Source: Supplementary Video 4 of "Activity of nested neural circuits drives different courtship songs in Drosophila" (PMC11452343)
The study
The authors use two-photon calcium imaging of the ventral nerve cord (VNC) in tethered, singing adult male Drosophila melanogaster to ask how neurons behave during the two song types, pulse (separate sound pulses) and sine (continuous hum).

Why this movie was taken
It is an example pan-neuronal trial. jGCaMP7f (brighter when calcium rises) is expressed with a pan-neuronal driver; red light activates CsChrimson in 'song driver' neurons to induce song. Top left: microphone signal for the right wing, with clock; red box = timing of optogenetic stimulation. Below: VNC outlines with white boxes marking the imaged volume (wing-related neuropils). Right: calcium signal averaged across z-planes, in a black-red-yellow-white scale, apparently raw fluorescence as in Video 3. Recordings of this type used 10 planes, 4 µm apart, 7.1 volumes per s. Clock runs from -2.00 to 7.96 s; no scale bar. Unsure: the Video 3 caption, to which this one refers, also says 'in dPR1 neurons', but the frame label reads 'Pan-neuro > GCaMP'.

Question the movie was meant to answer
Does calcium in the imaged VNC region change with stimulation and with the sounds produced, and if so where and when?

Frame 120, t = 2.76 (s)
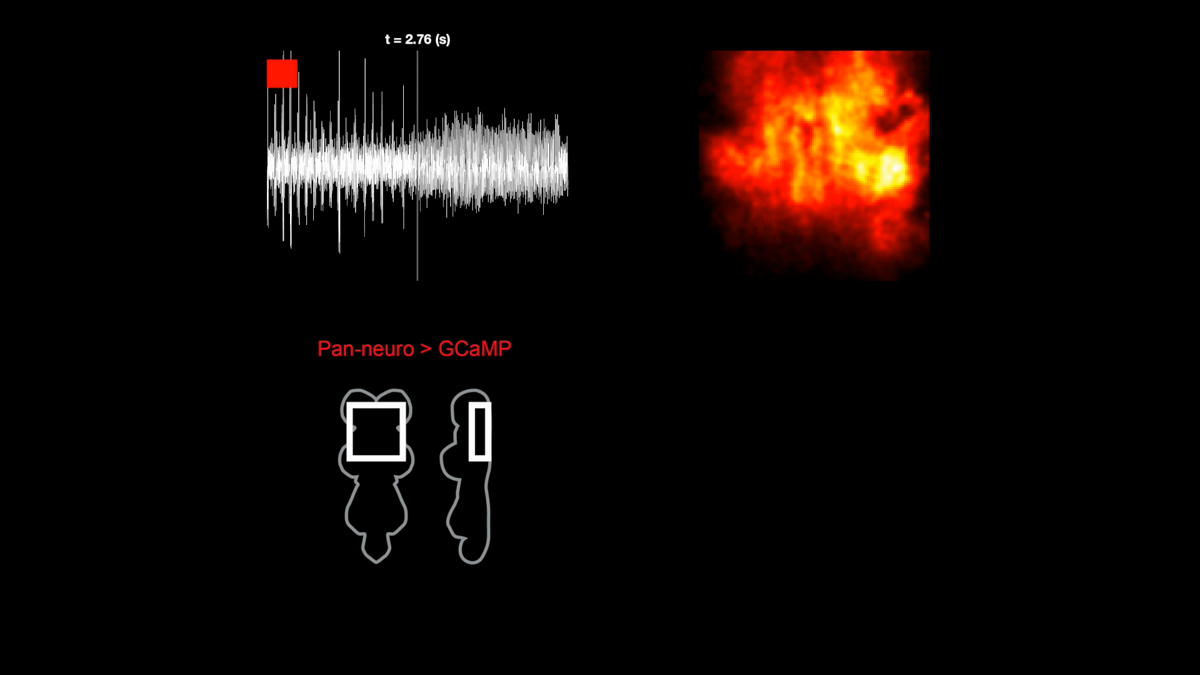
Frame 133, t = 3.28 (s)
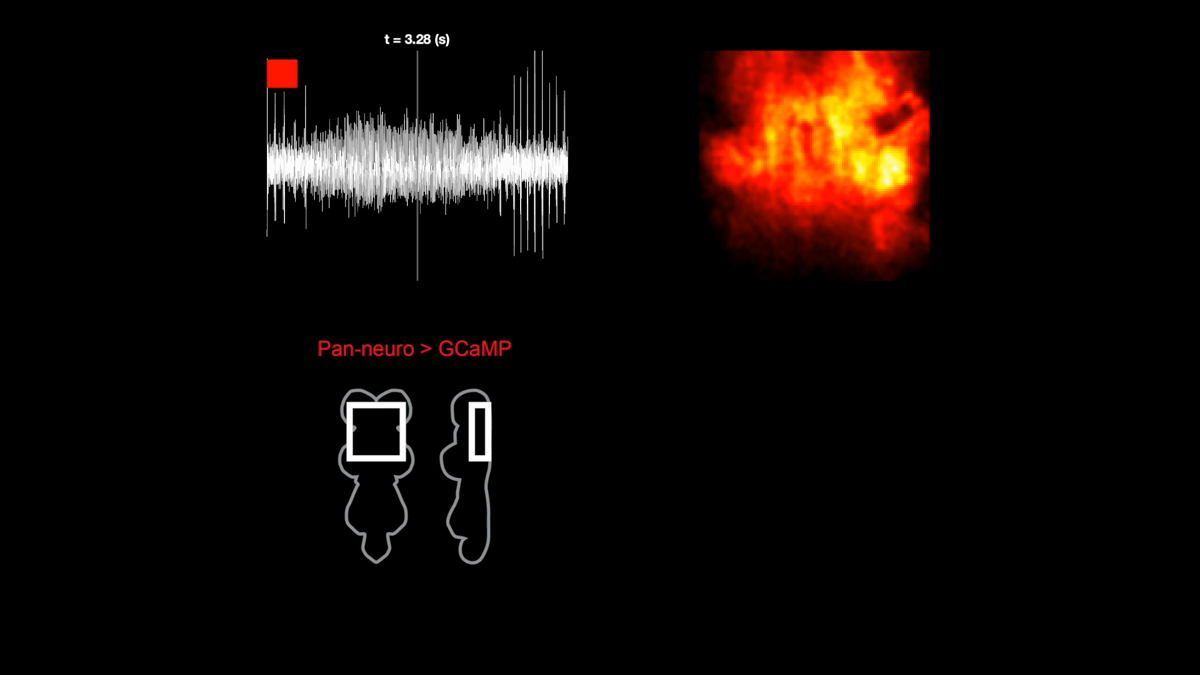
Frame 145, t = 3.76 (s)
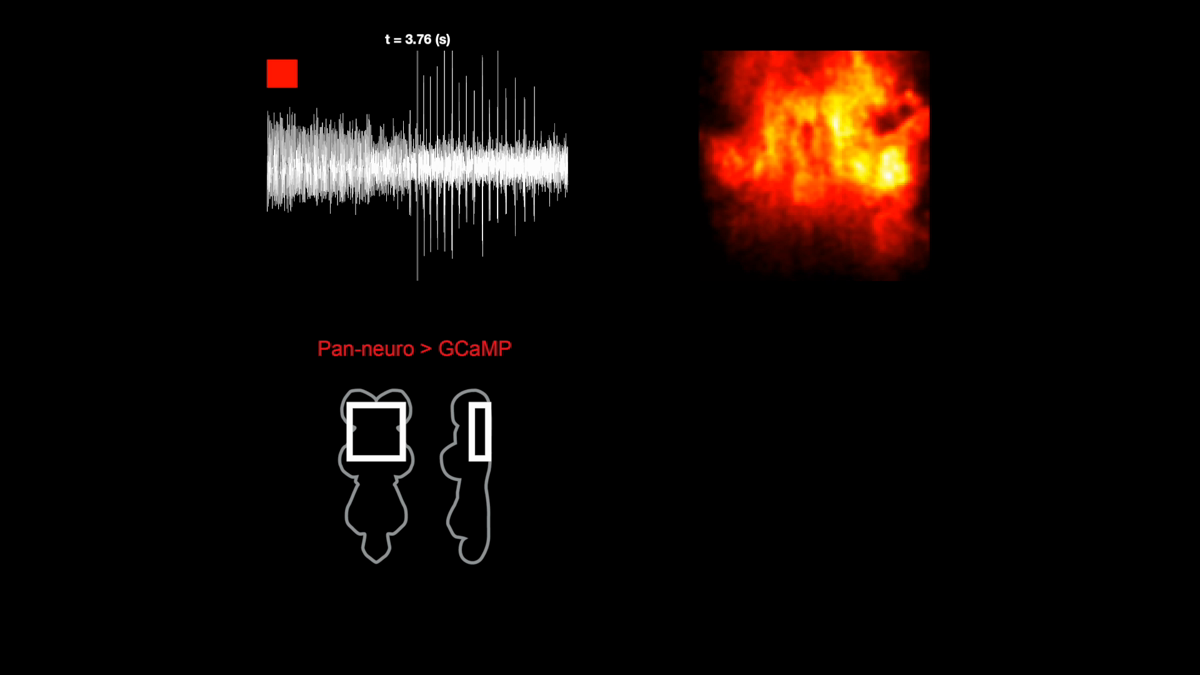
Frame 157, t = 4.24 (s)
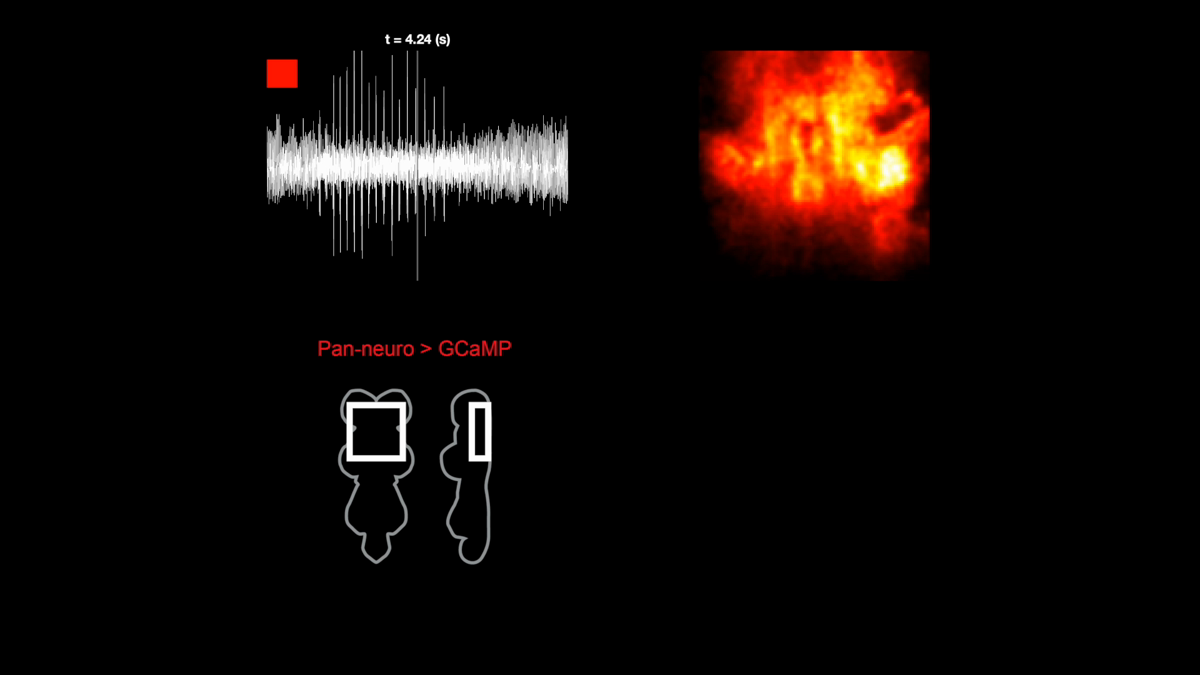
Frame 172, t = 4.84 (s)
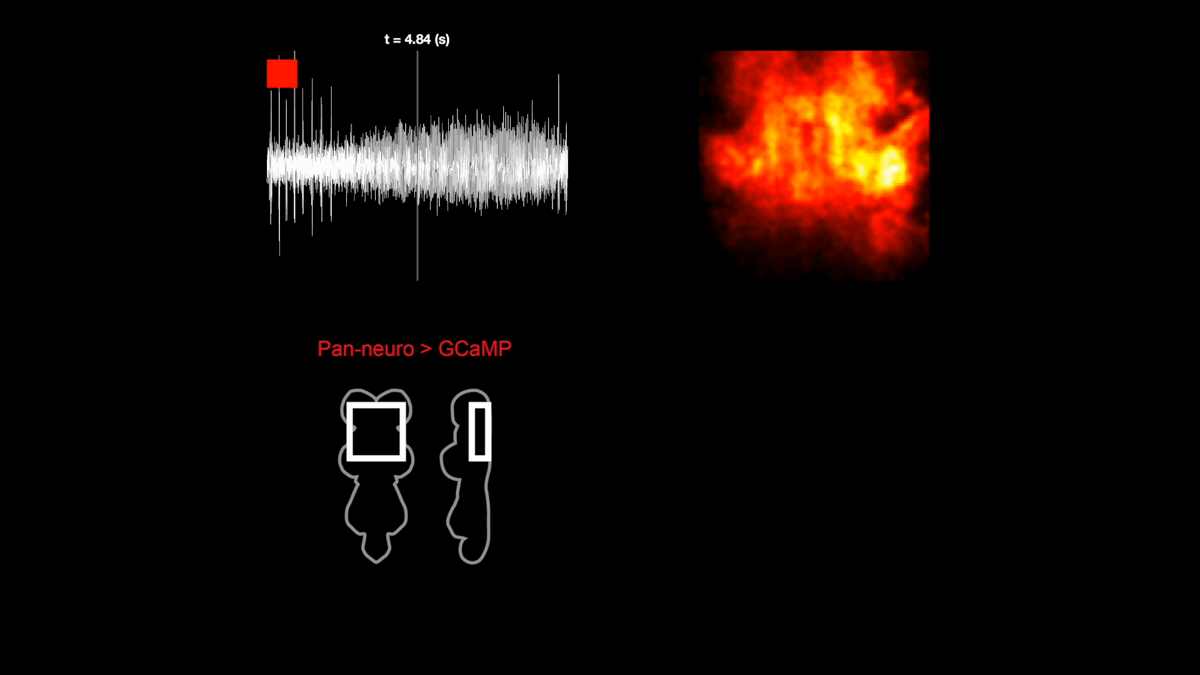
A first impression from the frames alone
Sine activity looks like a reduced subset of pulse activity, with no reciprocal sine region. Seen: in each hum the outer longitudinal and anterior neuropil stay near their pulse levels while the posterior midline and one posterior lateral area fall. No region brightens reliably in every hum. Two separate, mutually exclusive circuits would more simply predict some territory that gains in sine. Inference: sine may use a core set of neurons that pulse also uses, with pulse recruiting additional cells on top. From other work, some wing motor neurons (hg1, hg2) matter for sine only, so sine-specific cells should exist and may be hidden by pooling, or may lie outside the volume.

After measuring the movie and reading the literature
Hum song uses part of pulse-song activity
In this one trial, each of three switches from pulses to a hum dimmed the rear midline and one side of a male fly's wing nerve centre while other areas stayed about as active, with no area clearly switching on for the hum, which is already the source paper's main conclusion.

Limits first. This is one trial of one fly with three hum bouts. The movie cannot show which cells are active in both songs, and no independent pan-neuronal movie exists: Video 3 is the same trial shown plane by plane.

If separate circuits drove the two songs, some nerve-cord territory should gain as the hum begins. In this trial none clearly does. After registration, posterior midline dF/F falls by 34, 29 and 34% in the three hums and the right lateral patch by 27, 23 and 23%. Both drop at 5 of 5 transitions, and their statistics (t=23 and 18) exceed all 36 time-shifted songs. Outer bands and anterior neuropil change by at most about 14%, in mixed directions, within the null. The right outer band does dip about 10% in two hums. A left-lateral fall of 7-11% is consistent but matched by one shifted song.

Evidence against 'no hum region': a small anterior spot is brighter at 5 of 5 transitions, but I chose it from the map and about two of 36 shifted songs match it. Implanted hum-only signals were mostly found at 10% and fully at 20% of local response, not at 5%. The deepest plane falls more overall (hum-to-pulse ratio 0.82) than the top one (0.95), though no plane shows more than 0.6% hum-preferring pixels.

The other movies give a mixed check. Regression makes dPR1 pulse-preferring (t=8.6) and TN1A-2 higher outside pulse (t=-7.7), both beyond their nulls; a cruder bout-by-bout count was inconsistent. TN1A-2 shows that a cell type can gain in the hum without a visible matching region. In the paper, 25 of 38 song-selective TN1 neurons prefer the hum, while being active in pulse. So nesting describes the population, not each cell.

Calcium also lingers: the paper's dPR1 half-decay is about 1 s, similar to these hums, so some remaining midline signal may be carry-over. Light-driven activity cannot be separated here, since the light stays on.

The interpretation is the paper's own headline, stated in abstract, results and Discussion. Fig. 4c appears to plot this trial; Fig. 4d-g cover 12 flies, and Fig. 5 and Extended Data 7 tie the pulse signal to fru neurons. Roemschied and colleagues hold the rival mutual-inhibition model. The first reader's side argument fails: silencing hg1 or hg2 affects only sine, but that is need, not exclusive activity.

Verdict: observation confirmed; interpretation supported at the population level, mainly by the paper; nothing new remains.

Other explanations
1. Sine-preferring cells hidden by pooling. For: 25 of 38 selective TN1 cells and TN1A-2 gain in sine, with no matching region here; gains under about 10% would be missed. Against a large pulse-silent group: the paper finds the sine-preferring TN1 cells active in pulse too. About 60% that some sine-preferring signal is hidden; about 10% that a large sine-only, pulse-silent group is.
2. Sine cells outside the slab. For: only dorsal planes imaged; the medial recordings have more sine-preferring voxels than shuffle. Against: pulse preference dominates there too. About 10%.
3. Shared activity driven by light or the song driver. For: signal rises at light onset, before audible song; light never goes off in the movie. Against: driving only dPR1 or TN1A-2 gives overlapping widespread responses. About 20% as a partial contribution; not separable here.
4. Residual calcium carried into sine. For: the paper measures a dPR1 half-decay of about 1.0 s in sine and after light-off, comparable to hums of about 0.9-1.5 s, so pulse-only cells need not look silent. Against: midline signal flattens near 0.54 late in S3 and outer bands hold or rise. About 15%, higher than I first gave, for part of the remaining midline and lateral signal.
5. Motion, focus, saturation. Against: small shift, few saturated pixels, localised effect. About 3% for the main effect; plausible for the faint anterior gain.

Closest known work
PMC11452343 (opened; source paper): same trial, comparison and conclusion, over 12 pan-neuronal flies plus cell types. Nothing is left as new.
PMC10600009 (opened; Roemschied 2023): competing model with mutual inhibition and rebound between pulse and sine nodes. Differs: predicts reciprocal activity.
PMC10312520 (opened; wing premotor preprint): silencing hg1 or hg2 motoneurons affects only sine song. This is need, not exclusive activity.
Lillvis 2024 (Current Biology): not found in the open search, known only from citations, reported to support nesting by manipulation.
PMC3926192 (Shirangi 2013): tried, not in the open collection.

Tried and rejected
- Sine-selective region: cycle difference maps, regressions with linear or quadratic drift, three decay constants, registration, shift regressors, shifted-song nulls. Only weak anterior signal, within the null.
- Hidden by plane averaging: tested on Video 3 (same trial, 8 planes), rejected for strong signals. A pass with wrong panel boundaries was replaced.
- Pixel percentage as proof of pulse selectivity: rejected; shifted songs reach similar percentages.
- Image-left lateral fall as a firm finding: withdrawn to suggestive.
- Residual calcium at 5%: withdrawn; raised to 15% after Extended Data 3g.
- Bout-by-bout test in Videos 1 and 2: inconsistent with the regression, reported as such.
- 'Sine-only motor neurons should exist' from hg1/hg2: rejected as stated.

